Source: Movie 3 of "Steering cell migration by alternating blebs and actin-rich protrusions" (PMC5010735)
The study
The authors transplant single mesendoderm progenitor cells into zebrafish embryos during gastrulation, film them migrating, and ask how the protrusions a cell forms relate to its path. They sort protrusions into two types: blebs (spherical, initially devoid of actin) and actin-rich protrusions (containing actin throughout their expansion).

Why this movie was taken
It is a high-resolution example of one control cell, from a donor given cyclops mRNA to induce mesendoderm fate. Hosts in these experiments were generally MZoep mutants, which lack mesendoderm progenitors; the caption does not name the host. Green is Lifeact-GFP (filamentous actin). Red is GPI-RFP (plasma membrane) according to the caption, but the methods describe Dextran-Alexa 594 (cytoplasm), so which it is remains unsure. The white line is probably the path of the cell's centre of mass, as in a related figure; the green square is not explained. Single panel after a title card; two-photon, 63x objective, frames every 10-25 s; clock in min:sec, 11:24 in the last frame. Scale bar 10 µm.

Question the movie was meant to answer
How do the cell's protrusions and its direction of movement relate over time?

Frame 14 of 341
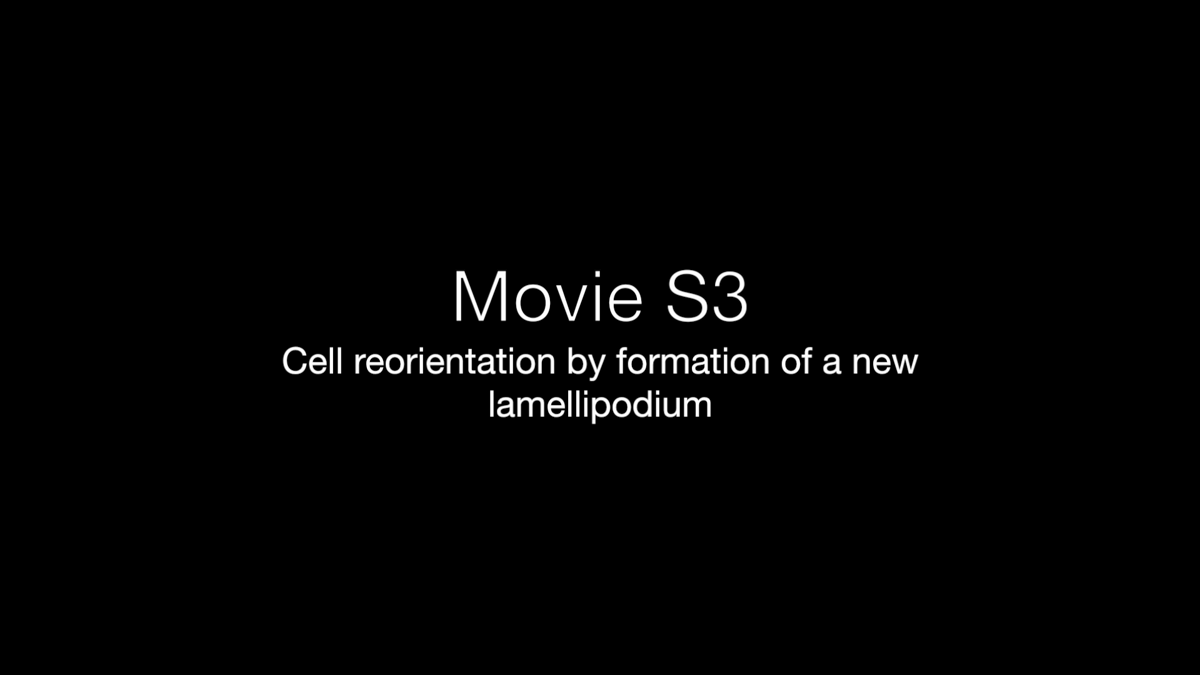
A mesendoderm progenitor is about to be followed as it crawls alone through a zebrafish gastrula. Nodal signalling specifies these cells, and here donor cyclops mRNA, encoding a Nodal ligand, imposes that fate. If the host is MZoep, as is usual in these experiments, its own cells cannot respond to Nodal, so the transplanted cell migrates without fellow progenitors.

Such a cell can push its front out in two ways. In a bleb, myosin-driven pressure inflates membrane that has come away from the cortex, and actin reassembles beneath it afterwards. In an actin-rich protrusion, filament polymerisation, typically Arp2/3-driven in lamellipodia, pushes the membrane from the start. Lifeact-GFP should separate them by whether filaments fill the protrusion as it expands, while the second label shows the cell's outline or volume. To move the body, a protrusion must also gain traction on its surroundings while the rear contracts.

The test is one of order: does a new protrusion appear off-axis before the path bends, or does the cell turn first and protrude afterwards? The title card proposes reorientation by a new lamellipodium, but it shows no cell, so polarity, protrusions and heading at the start are still unknown.

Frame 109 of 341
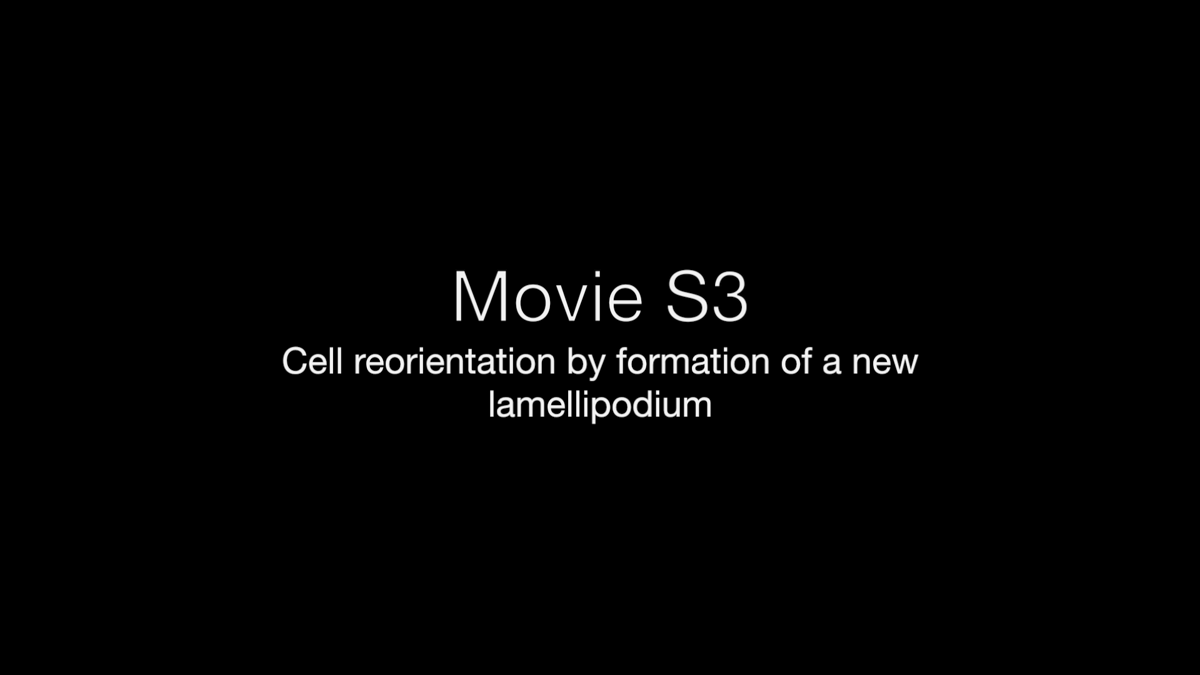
The progenitor has not yet come into view: the title card is still up, so this interval shows nothing about its actin, its shape or its path. The unchanged card is not a resting phase of the cell, and no biological time can be counted until the movie's clock appears.

The card's claim that a new lamellipodium reorients the cell therefore remains untested. When the cell appears, its starting state will matter: a progenitor that already has a Lifeact-rich front would have to build a competing one to turn, whereas an unpolarised one would only be choosing its first direction.

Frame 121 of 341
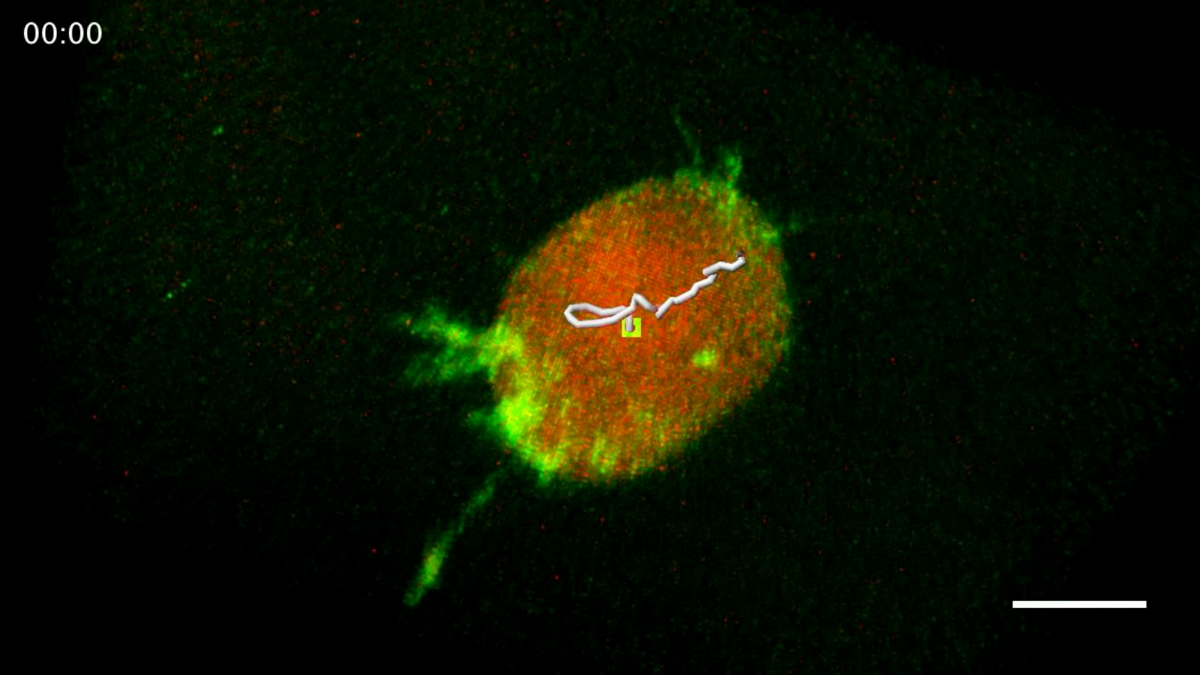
The progenitor is already polarised when the clock starts: filamentous actin is concentrated along one side of its body, which is just over 20 µm across. There Lifeact-GFP marks a dense cortical patch, a branched protrusion about 8 µm long and a thinner process reaching about 13 µm away. The opposite side carries only a few short, fine, weaker extensions, so the asymmetry is strong but not exclusive. No spherical, actin-free bulge is visible. Filaments fill the larger protrusions, which suggests polymerisation-driven growth, though one time point cannot tell growth from retraction.

The path seems to be drawn in full in advance, with the square probably marking the present centre. If so, the cell will first travel toward its actin-rich side, then double back and leave the opposite way. A new front would then have to compete with this one.

The second label fills the body without a bright rim, favouring cytoplasmic dextran over a membrane marker.

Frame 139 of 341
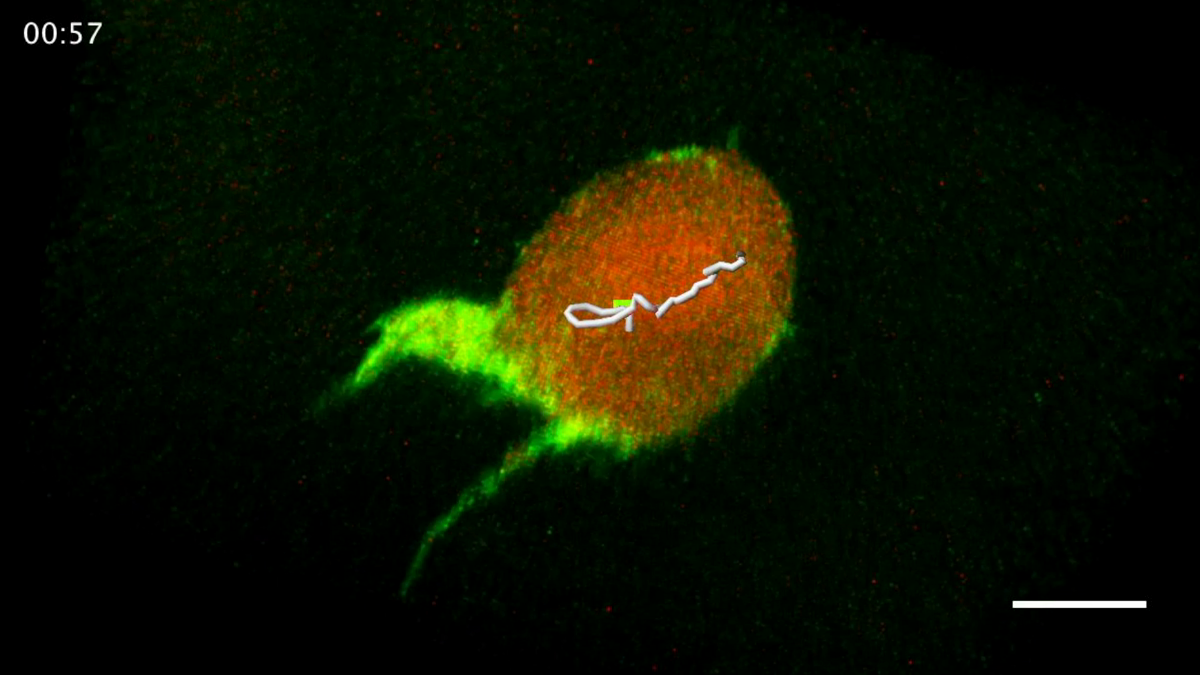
The progenitor is consolidating one dominant actin-rich front. The branched protrusion merges into a single broad arm and extends from about 7 to 14 µm within a minute, its tip bending toward the thin process. Lifeact-GFP fills the arm at each stage and grows denser, with no actin-free bulge, which now supports growth by polymerisation, probably Arp2/3-driven, over blebbing. Most fine extensions on the opposite side withdraw, as expected if the strong front draws on shared actin regulators or suppresses rivals, though neither is tested here.

The thin process keeps its tip nearly in place while the nearby body edge pulls back and its base thickens, so the tip may be anchored.

The body has barely followed: the square advances about 2 µm along the line, supporting its role as present centre. This first step is mostly sideways to the arm, correcting my expectation of immediate travel toward the actin-rich side. Extension thus precedes any clear movement along the arm.

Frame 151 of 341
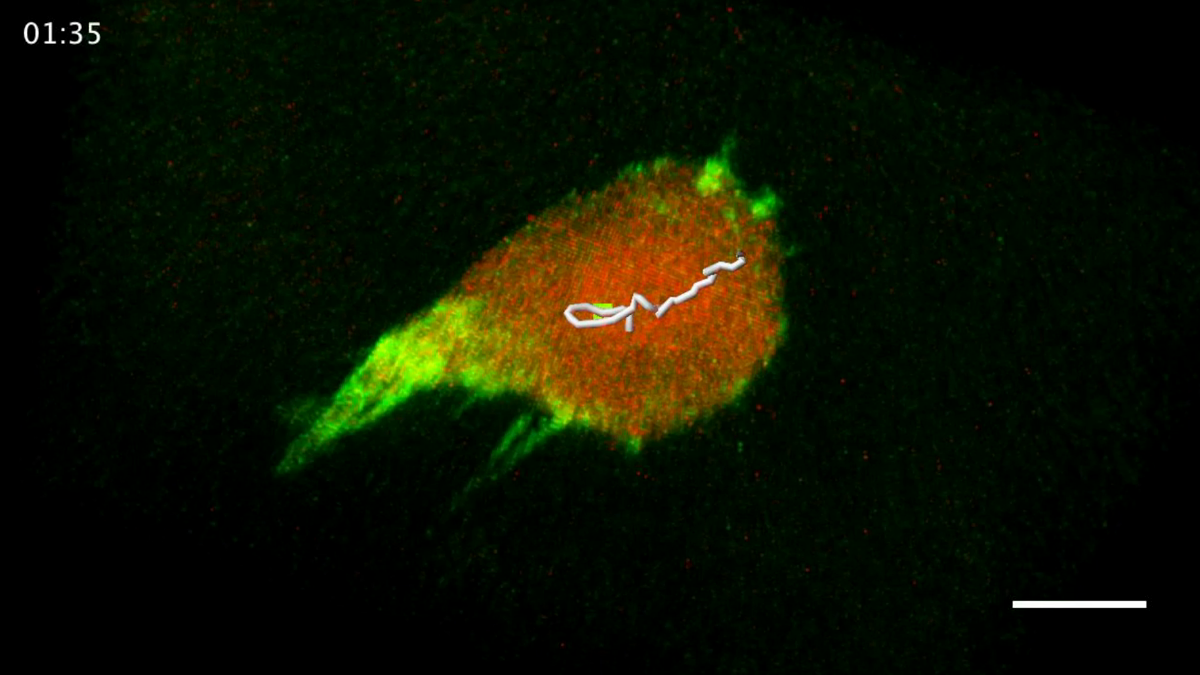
The progenitor now starts to move its body toward its actin-rich front. The arm briefly forks, then resolves into one tapered protrusion whose tip lies about 5 µm beyond its earlier position, with lengthwise Lifeact-rich strands that suggest bundled filaments. Its base widens and fills with the second label as the round body becomes teardrop-shaped, so cell contents are following the protrusion. The centre shifts about 1.5 µm, roughly toward the arm, and the opposite edge retreats slightly. Protrusion thus preceded this movement; the arm has probably gained traction, though adhesion and myosin are not labelled.

The thin process loses about 8 µm, mostly in the first 20 seconds, and splits into two faint strands. Its tip therefore did not stay anchored, as I had suggested.

Small actin foci appear at the opposite end by 01:35. They could be contracting rear cortex or the start of new protrusions, so rivals to the front are not fully suppressed.

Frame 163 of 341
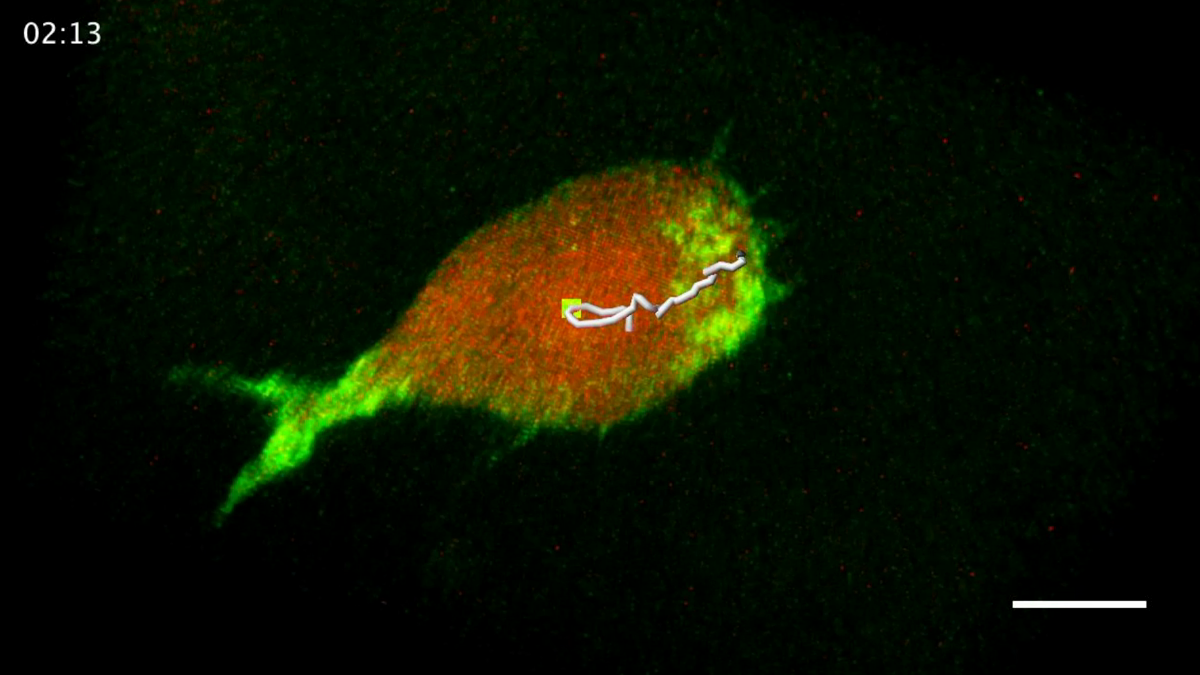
The progenitor is still moving behind its actin-rich arm, but it is now assembling a second actin domain at the opposite end. The arm's main tip gains about 6 µm and a side branch grows from its flank, reaching further by 02:13. Lifeact-GFP fills both, with no bleb-like bulge. Yet the arm narrows, its dense basal patch shrinks, and the thin process nearly disappears. The body tapers as the centre moves about 2.5 µm toward the arm side.

At the opposite end, the small foci become streaks by 01:54 and then a broad cortical band with short spikes. That edge still retreats by about 1.5 µm, so the band is not yet a working front. It could be contractile rear cortex pushing the body forward, or a new site of polymerisation that will compete with the arm.

The centre has reached the drawn path's turning point, so this actin build-up precedes the reversal. Outward growth there would favour a new front; continued retreat would favour contraction.

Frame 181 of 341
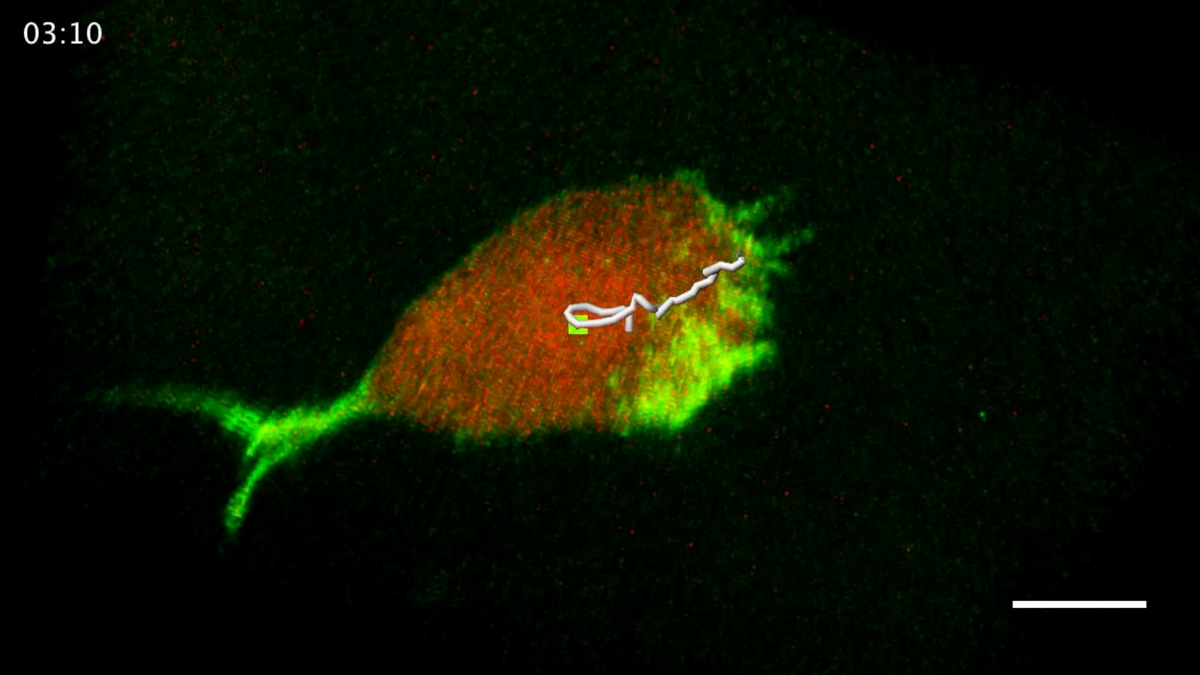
The progenitor is turning the opposite actin domain into a second front, so it is now polarised at both ends. Lifeact-GFP fades along part of the cortical band and gathers on the flank. By 02:51 a dense, ragged patch there stands only 1-2 µm beyond the edge of 02:13, but by 03:10 it stands 2-3 µm beyond and carries a pointed projection; spikes beside it also lengthen. Filaments fill this outgrowth and the flank edge no longer retreats, which favours polymerisation over the purely contractile rear I had considered.

The old arm is weakening without collapsing: its shaft thins to a stalk and its basal actin declines, although one branch creeps about 3 µm further and the other tip stays nearly in place. The two ends may be competing for actin or Rac activity, which is not labelled.

The centre stalls near 02:32, then shifts by about 1 µm toward the new patch. Actin assembly thus leads the turning point by at least half a minute, whereas outward growth begins at about the same time as the stall and comes before only the clear reversal, which is not yet under way. A shift this small could partly reflect changing shape.

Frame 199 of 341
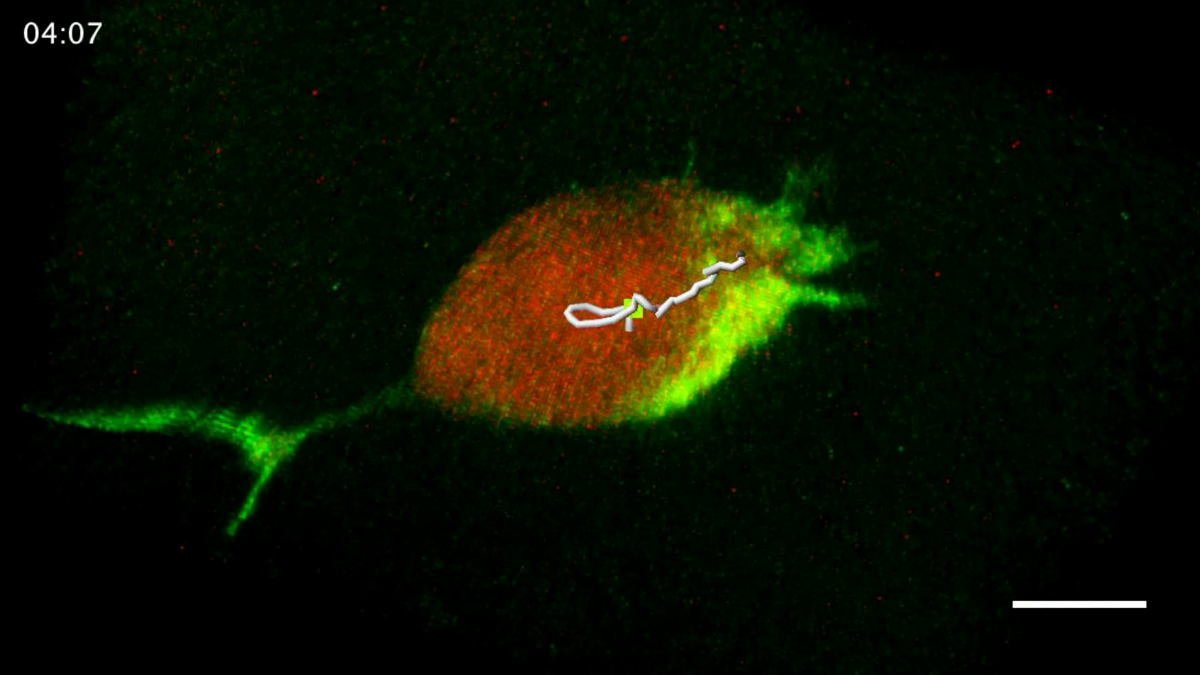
The progenitor has now reversed: its body moves steadily toward the new actin-rich front, and the former leading arm has become a trailing tether. The centre travels about 4 µm in under a minute while the edge beside the old arm retreats by a similar distance, so this is displacement of the body rather than only the shape change I allowed for. New-front assembly therefore preceded reversal, although the old arm was still attached.

At the new front, a lobe emerges between the dense patch and the spikes by 03:29, then develops into several lobes and spikes reaching 4-7 µm further. Lifeact-GFP fills them throughout, again favouring polymerisation over blebbing, and they lie roughly along the path ahead. The dense patch spreads into a band beneath them.

The old arm's stalk stretches, thins and dims, and the body's tapered end rounds up. The second label almost vanishes from the stalk but a small pocket stays at the arm's fork, so most contents have left the arm while some cytoplasm is stranded there. Yet one branch lengthens by 7-8 µm and the other tip stays put. Losing the lead thus does not require retraction; the stationary tip may still be anchored.

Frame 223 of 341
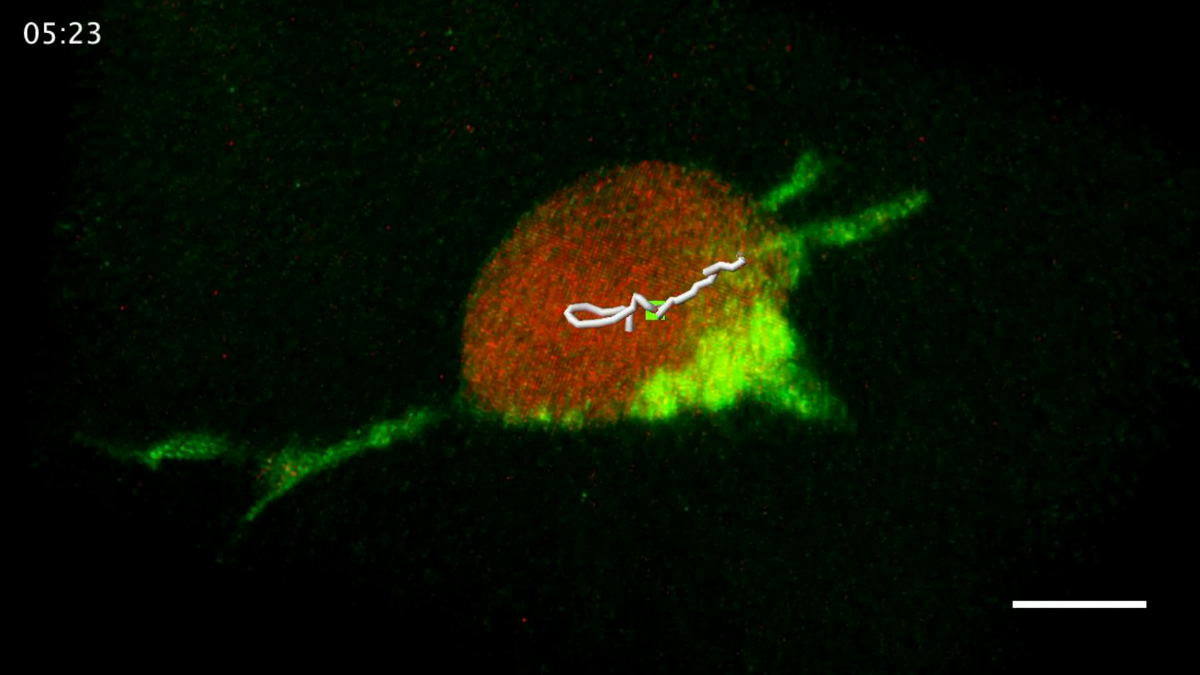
The progenitor is sorting its broad new front into distinct protrusions while it draws in its rear. The lobes resolve into two fingers: one stays short, while the other lengthens steadily to about 10 µm, roughly along the path ahead. The thin spike beside them disappears by 04:45. Over the dense flank patch, a ragged edge becomes a cone several micrometres long by 05:23. Lifeact-GFP fills finger and cone throughout, again favouring polymerisation, so the front now has two actin-rich branches pointing in diverging directions.

The body's rear edge advances about 3.5 µm while its front edge barely moves, so the body rounds up and its centre gains only about 2 µm. Probably actomyosin contracts the rear. The centre dips slightly toward the flank after 04:45, as the cone appears, though rounding could contribute.

The old arm's tips hold until about 04:45, then fade and draw back while its stretched stalk gains Lifeact signal. Its presumed anchor is probably releasing, with actin redistributing or assembling nearer the body.

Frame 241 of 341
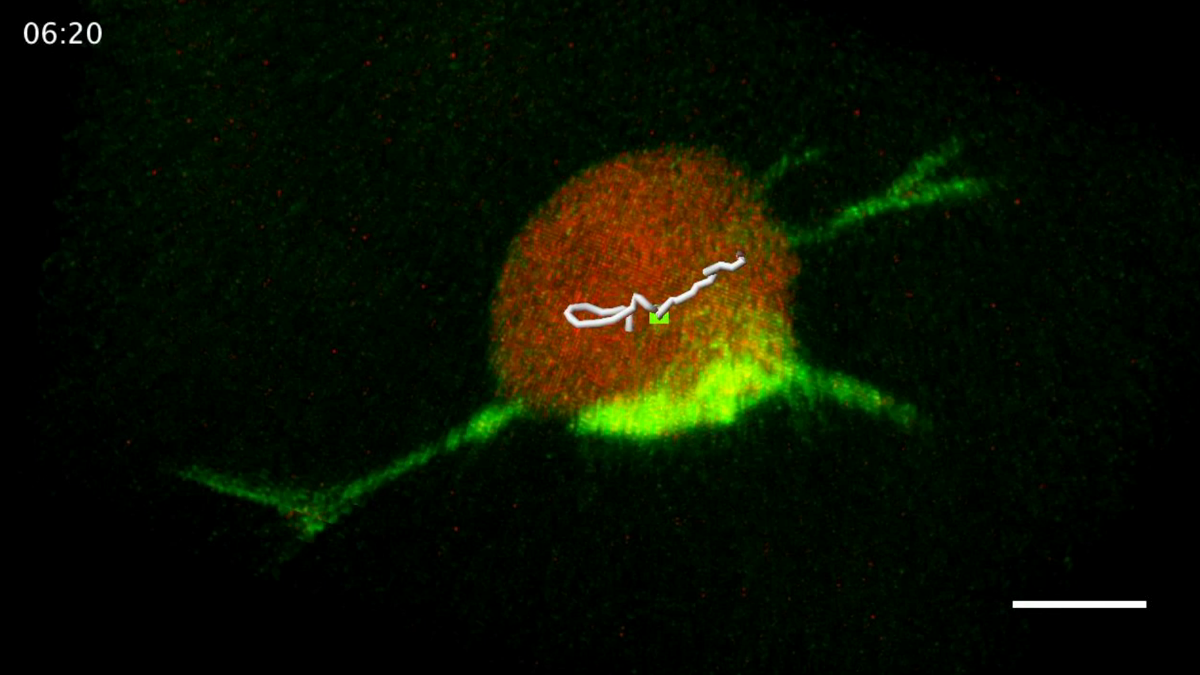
The progenitor has stalled while its diverging actin-rich protrusions keep growing. The long finger gains about 4 µm and forks near its tip by 06:01, and the cone stretches into a slender process about 10 µm long. Lifeact-GFP fills both, still without a bleb-like bulge, while the short finger thins and fades.

The centre edges forward by under 1 µm until 06:01, then slips back toward the flank, so these protrusions do not yet move the body. They may lack traction or pull against each other. The dense actin patch spreads rearward along the flank, whose edge bulges about 1.5 µm by 06:20; this may explain the slip. The drawn path ahead nevertheless runs closer to the long finger, so the densest actin need not set the next heading.

The rear edge advances about 2 µm, rounding the body further. The old arm's far tip retracts about 8 µm, mostly before 06:01, but its stalk stays straight and slightly lengthens, probably under tension and still resisting the body.

